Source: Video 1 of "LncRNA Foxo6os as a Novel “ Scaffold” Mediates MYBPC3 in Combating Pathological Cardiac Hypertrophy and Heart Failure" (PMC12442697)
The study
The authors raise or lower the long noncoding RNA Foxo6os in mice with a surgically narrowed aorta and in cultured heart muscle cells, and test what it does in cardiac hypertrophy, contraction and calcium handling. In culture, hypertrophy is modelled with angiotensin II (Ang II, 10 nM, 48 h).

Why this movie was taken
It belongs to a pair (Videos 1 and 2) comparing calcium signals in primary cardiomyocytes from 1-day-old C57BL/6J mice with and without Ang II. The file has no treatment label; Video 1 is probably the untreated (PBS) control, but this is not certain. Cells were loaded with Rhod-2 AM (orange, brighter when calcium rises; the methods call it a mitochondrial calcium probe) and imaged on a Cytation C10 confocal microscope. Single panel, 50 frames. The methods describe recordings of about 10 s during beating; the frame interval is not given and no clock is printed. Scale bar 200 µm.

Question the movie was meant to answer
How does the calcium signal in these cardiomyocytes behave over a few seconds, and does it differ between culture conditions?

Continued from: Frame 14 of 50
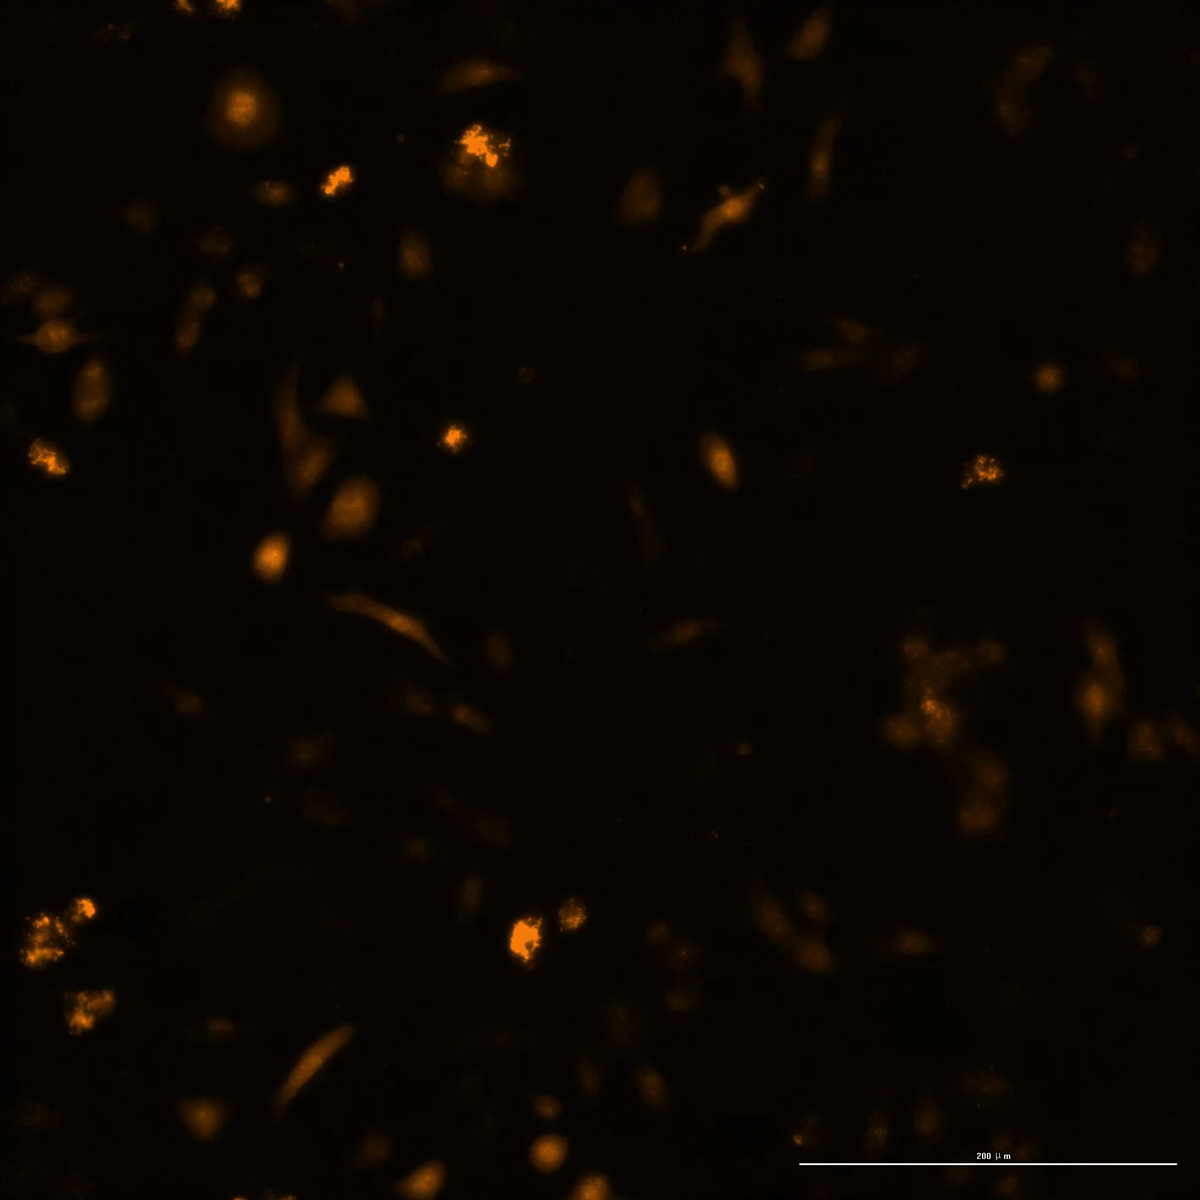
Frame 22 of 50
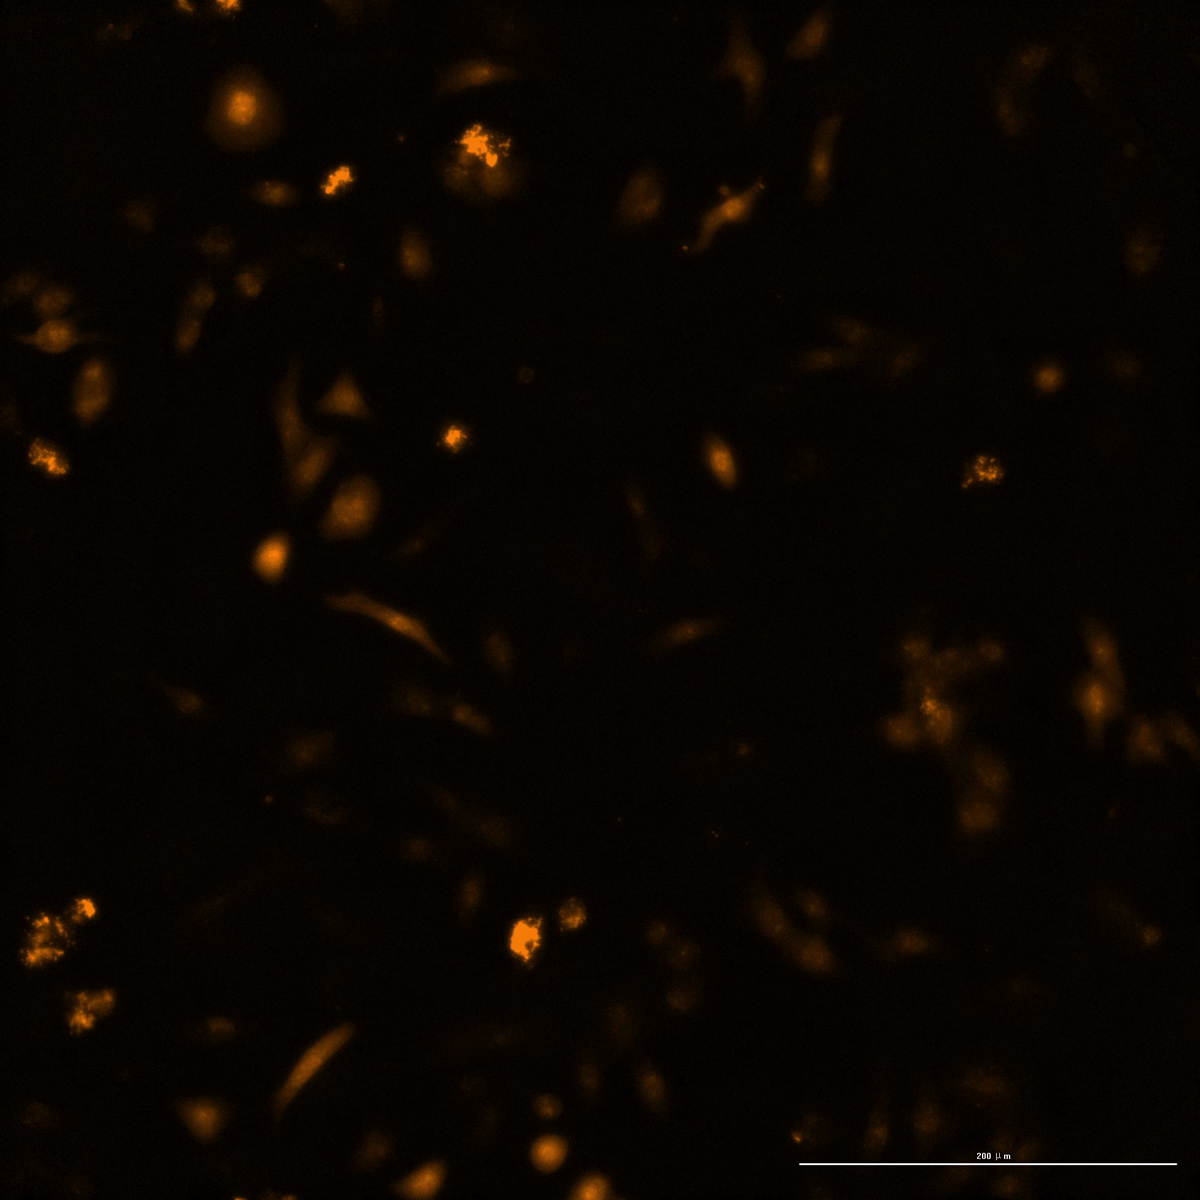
The cultured myocytes keep cycling calcium, but with smaller transients on a rising resting signal. The large right-hand group fires at frames 15 and 19, brightening together from end to end within one frame, then loses most of the frame 19 rise by frame 20 and settles by 21 to 22. Counting from its beat at frame 2, this fits a fairly regular period slightly over four frames (roughly 0.85 s if the recording lasts 10 s). These flashes are only about half to two-thirds the size of the one at frame 6. The neighbouring far-right cells rise one frame earlier, at 18, and the more brightly loaded of them stay up, which again argues against tight electrical coupling between the two clusters. The coupled pair left of centre now also beats at 15 and 19.

The isolated oval cell right of centre does not recover: it holds about 40% above its level before frame 13 and flashes again at 19 and 21 from that plateau. It therefore still releases calcium while its resting signal remains raised. The rounded cell below the coupled pair also stays bright and creeps higher. Resting Rhod-2 in a typical cell has gained roughly another 13% since frame 14, so gradual calcium loading remains possible.

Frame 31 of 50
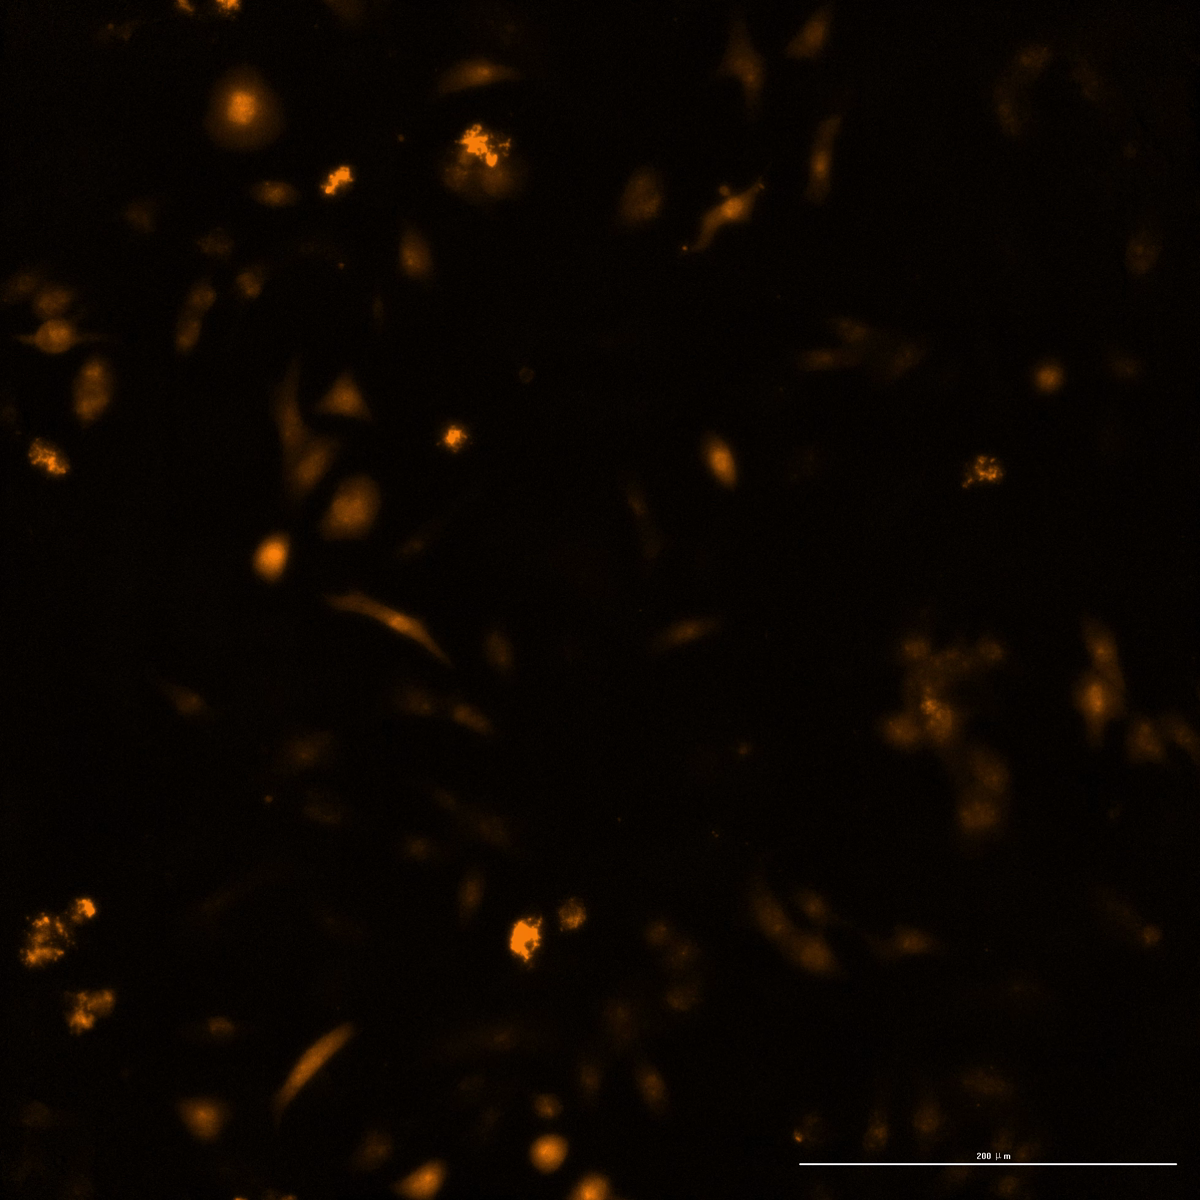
The beat persists while each calcium transient shrinks. The large right-hand group still fires on schedule at frames 24 and 28, but these flashes are about 40% and then under 30% of its frame 6 flash, and the coupled pair left of centre weakens in the same way. Resting Rhod-2 in a typical cell rises by roughly another 9% from frame 22, to nearly half as much again as in frame 1. The flashes shrink in absolute terms, so a brighter resting signal is not simply diluting them. Steady timing with falling amplitude suggests that the pacemaker still works while less calcium is released per beat, perhaps because sarcoplasmic reticulum stores are lower or release channels inactivate. Mitochondria retaining calcium from each beat could raise the resting signal, but dye or light effects could contribute.

The rounded cell below the coupled pair now rises only slowly and stays bright through frame 31, some 17 frames after its jump (about 3.4 s if the recording lasts 10 s), far longer than a beat. Its clearance may be impaired or its membrane leaky, though it has not visibly blebbed or shrunk. Rhod-2 alone cannot separate cytosolic from mitochondrial overload there.

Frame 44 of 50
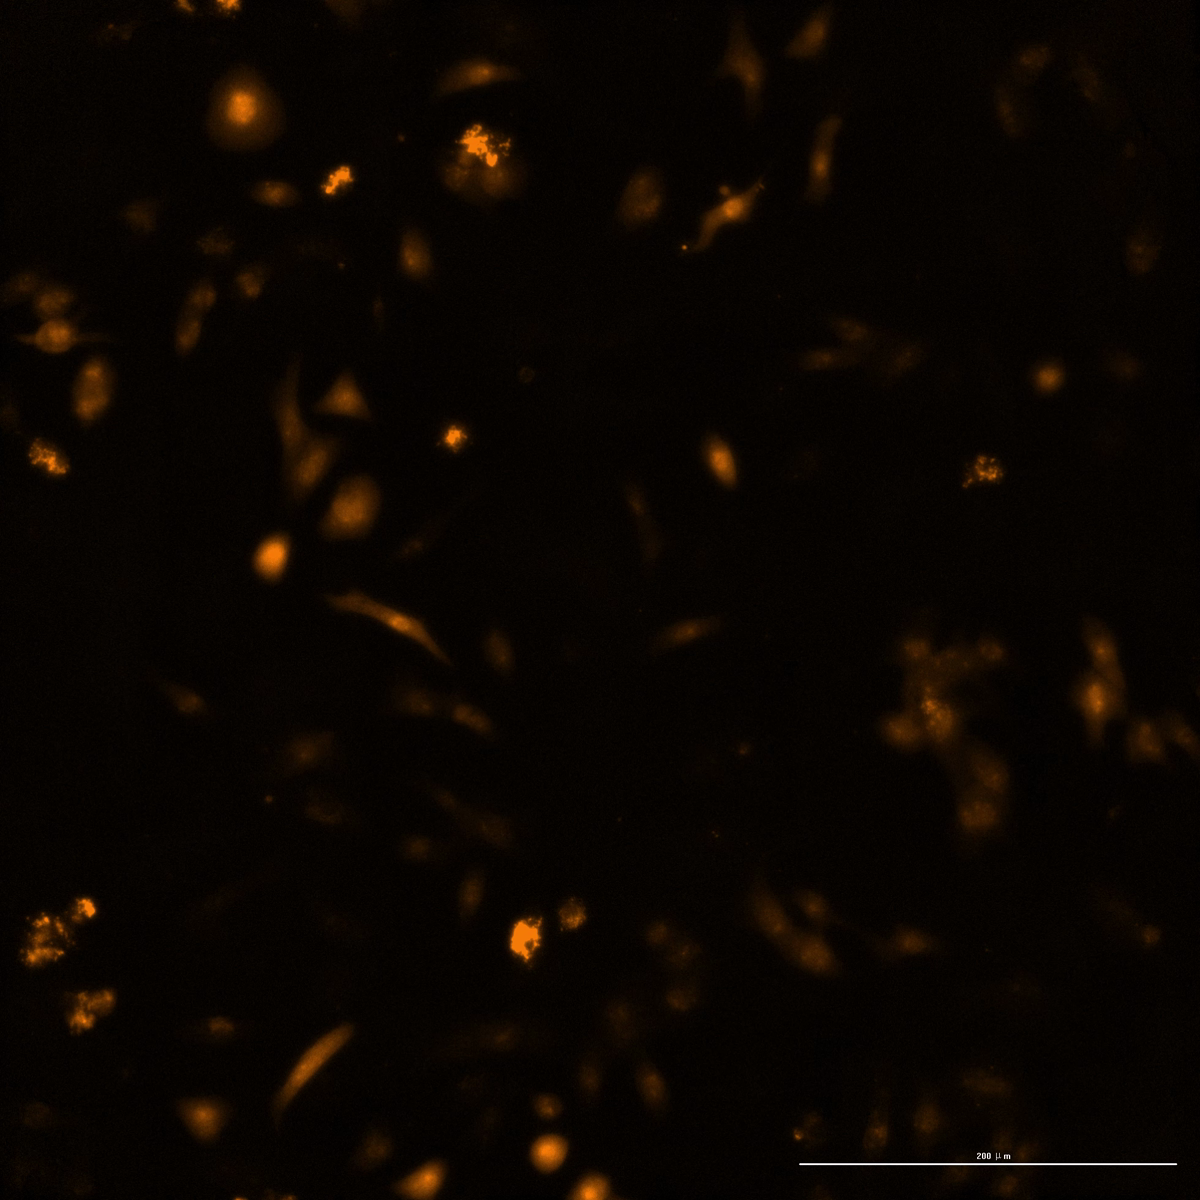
The myocytes still beat, but their calcium transients are now faint. The large right-hand group brightens slightly at frames 33, 38 and 42, close to the beats its four-to-five-frame rhythm predicts, with rises of only about a fifth of its frame 6 flash or less. Its pacemaker has therefore not paused; what has faded is the calcium signal per beat. The thin cell beside the coupled pair also keeps a weak rhythm of about three frames, at 33, 36 and 39. The pair itself flashes clearly at 41, and the left-edge cluster at 36. The far-right cluster steps up at 35 and stays brighter.

Resting Rhod-2 rises more slowly now, by roughly 8% in a typical cell since frame 31. That levelling could mean entry and removal are approaching balance at a higher calcium level, or that the dye change is running out. The rounded cell below the coupled pair remains bright, now about 30 frames after its jump (about 6 s if the recording lasts 10 s). It keeps its shape and dye, which makes a grossly leaky membrane less likely than I suggested. Impaired clearance or sustained entry through channels fits better, though mitochondrially trapped dye could also persist, and its core is close to the top of the display range.

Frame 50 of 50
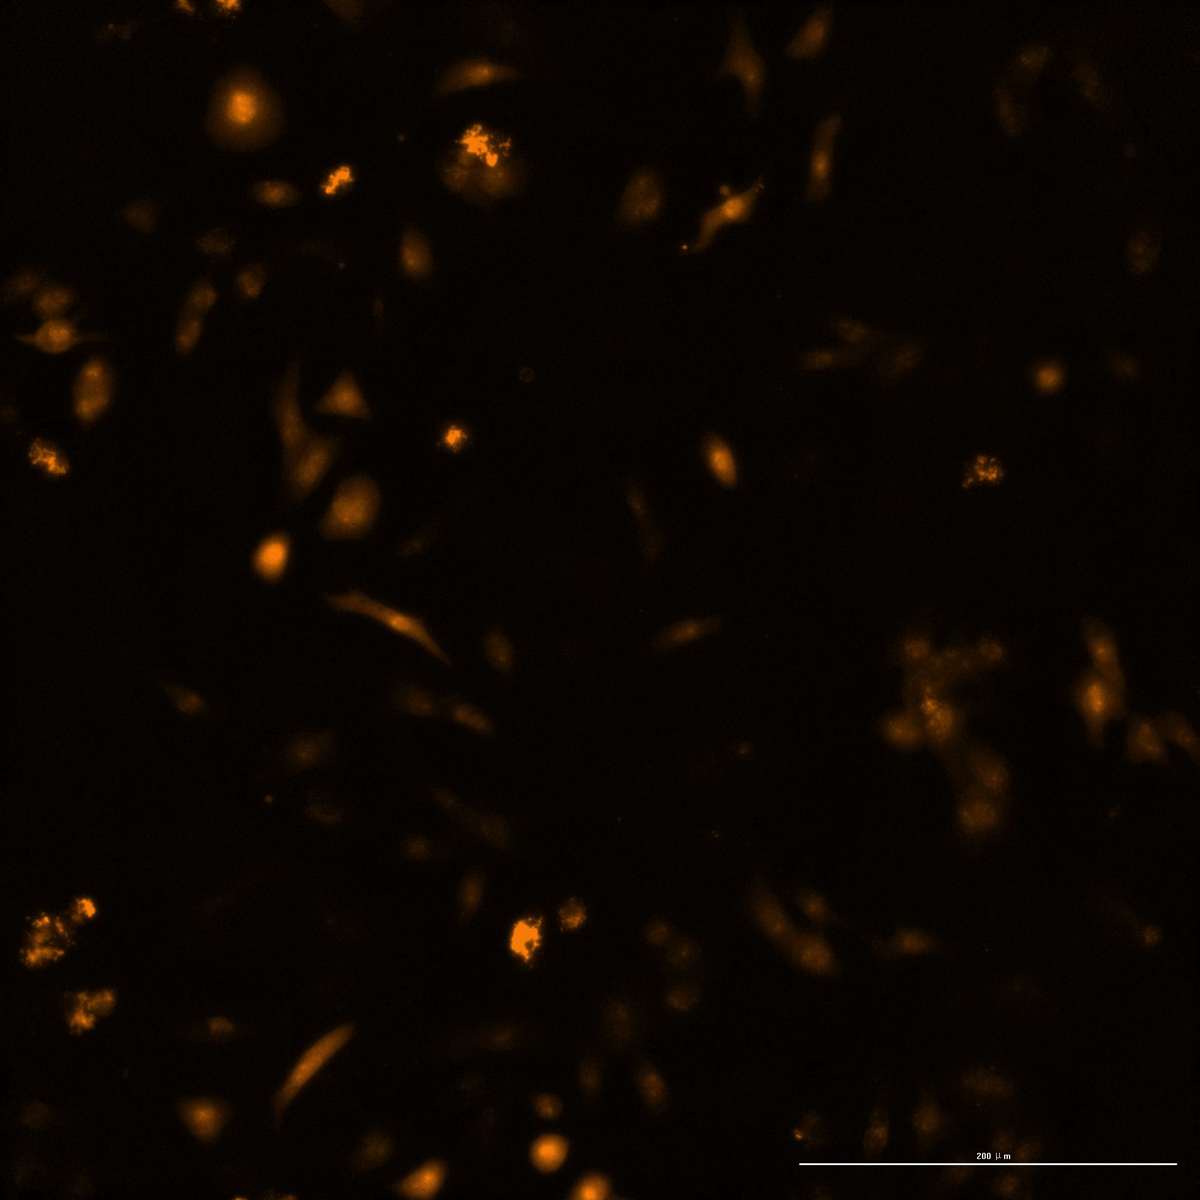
The myocytes end the recording with a raised resting calcium signal and barely detectable beats. The large right-hand group shows only a faint rise at frame 46, but that is when its earlier rhythm predicts a beat. The thin cell beside the coupled pair flickers at 45 and 48, and the left-edge and far-right cells rise slightly near 47 and 49. The pacemaker activity therefore probably continues while calcium release per beat has become very small. Depleted sarcoplasmic reticulum, inactivated release or light damage could do this; the movie cannot tell these apart.

Resting Rhod-2 has almost levelled off, gaining about 2% in a typical cell since frame 44, and stands roughly 60% above frame 1. The granular bodies are, if anything, slightly dimmer than at the start, so this is a change within the cells rather than a brighter lamp. Calcium loading would fit, as would a slow light-driven change in the dye. The rounded cell below the coupled pair stays bright and intact, so its calcium or trapped dye has not cleared. Overall, the early transients were brief and local, with timing shared within clusters rather than across the whole culture, but this movie alone cannot show whether Ang II changes that pattern.

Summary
These neonatal cardiomyocytes probably drive each calcium transient with an action potential: L-type entry triggers sarcoplasmic reticulum release, then SERCA and the sodium-calcium exchanger clear it. If 50 frames span about 10 s, each frame is about 0.2 s. Single cells and clusters fire brief transients on separate schedules, while cells within a cluster rise together, suggesting gap-junction coupling. The large right-hand group keeps a period of about 4.4 frames (0.9 s) from frame 2 to frame 46, but its flashes shrink to a small fraction of the one at frame 6. The coupled pair left of centre slows from two-frame to roughly four-frame intervals.

Resting Rhod-2 meanwhile climbs by about 60% in a typical cell, mostly in the first half, while the granular bodies dim slightly. A few cells step up and stay up: the long spindle at frame 6, the isolated oval cell at 13 and the rounded cell below the pair at 14.

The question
The first half is answered fairly well. Rhod-2 shows fast, local transients, mostly falling within one or two frames, whose rhythm persists while their size fades over a rising resting signal. Of 80 outlined bodies, including debris, 48 flash by over 10% at least once. Coarse sampling hides true peaks and decay constants, and unresolved mitochondria leave the cytosolic and mitochondrial shares unknown.

The second half stays open. The same fading and rise occur in the paper's other three recordings, so they are not specific to this culture. In Video 2 the largest cluster fires roughly every 3.5 frames, somewhat faster if frame intervals match. With one unlabelled field each and different cell clustering, that cannot be credited to Ang II. Known treatments, matched timing and replicate cultures are needed.

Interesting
1. Transients fade but the beat survives. The late, tiny rises of the large group still fall on its rhythm, so release probably weakens more than pacemaking does. The fading is clear; its cause is uncertain. All four recordings share it, which points to light or dye stress. Continuing dye de-esterification seems too slow for 10 s, as protocols allow 30 min or more (PMC8818789). Vary light dose, include dark pauses, and combine a voltage dye with a ratiometric calcium dye; a caffeine pulse would test store depletion.

2. Lasting steps come at different times in separate cells, often as a flash with incomplete recovery. The oval and rounded cells step one frame apart but lie about 240 µm apart, too far for diffusing ATP in that time. Cell-autonomous sustained entry, poor clearance or mitochondrial retention fits better. The steps are clear; the mechanism is a guess. Test uniporter block and removal of outside calcium, and identify the cells with troponin staining.

3. In the long spindle, the arms brighten most during the frame 6 flash and then partly recover, while the centre stays high. The retained signal may lie in the nucleus or in mitochondria around it, but the centre was already brighter in frame 1 and may simply be thicker. My confidence is low. Co-image a nuclear stain, TMRM and a mitochondrially targeted calcium sensor.

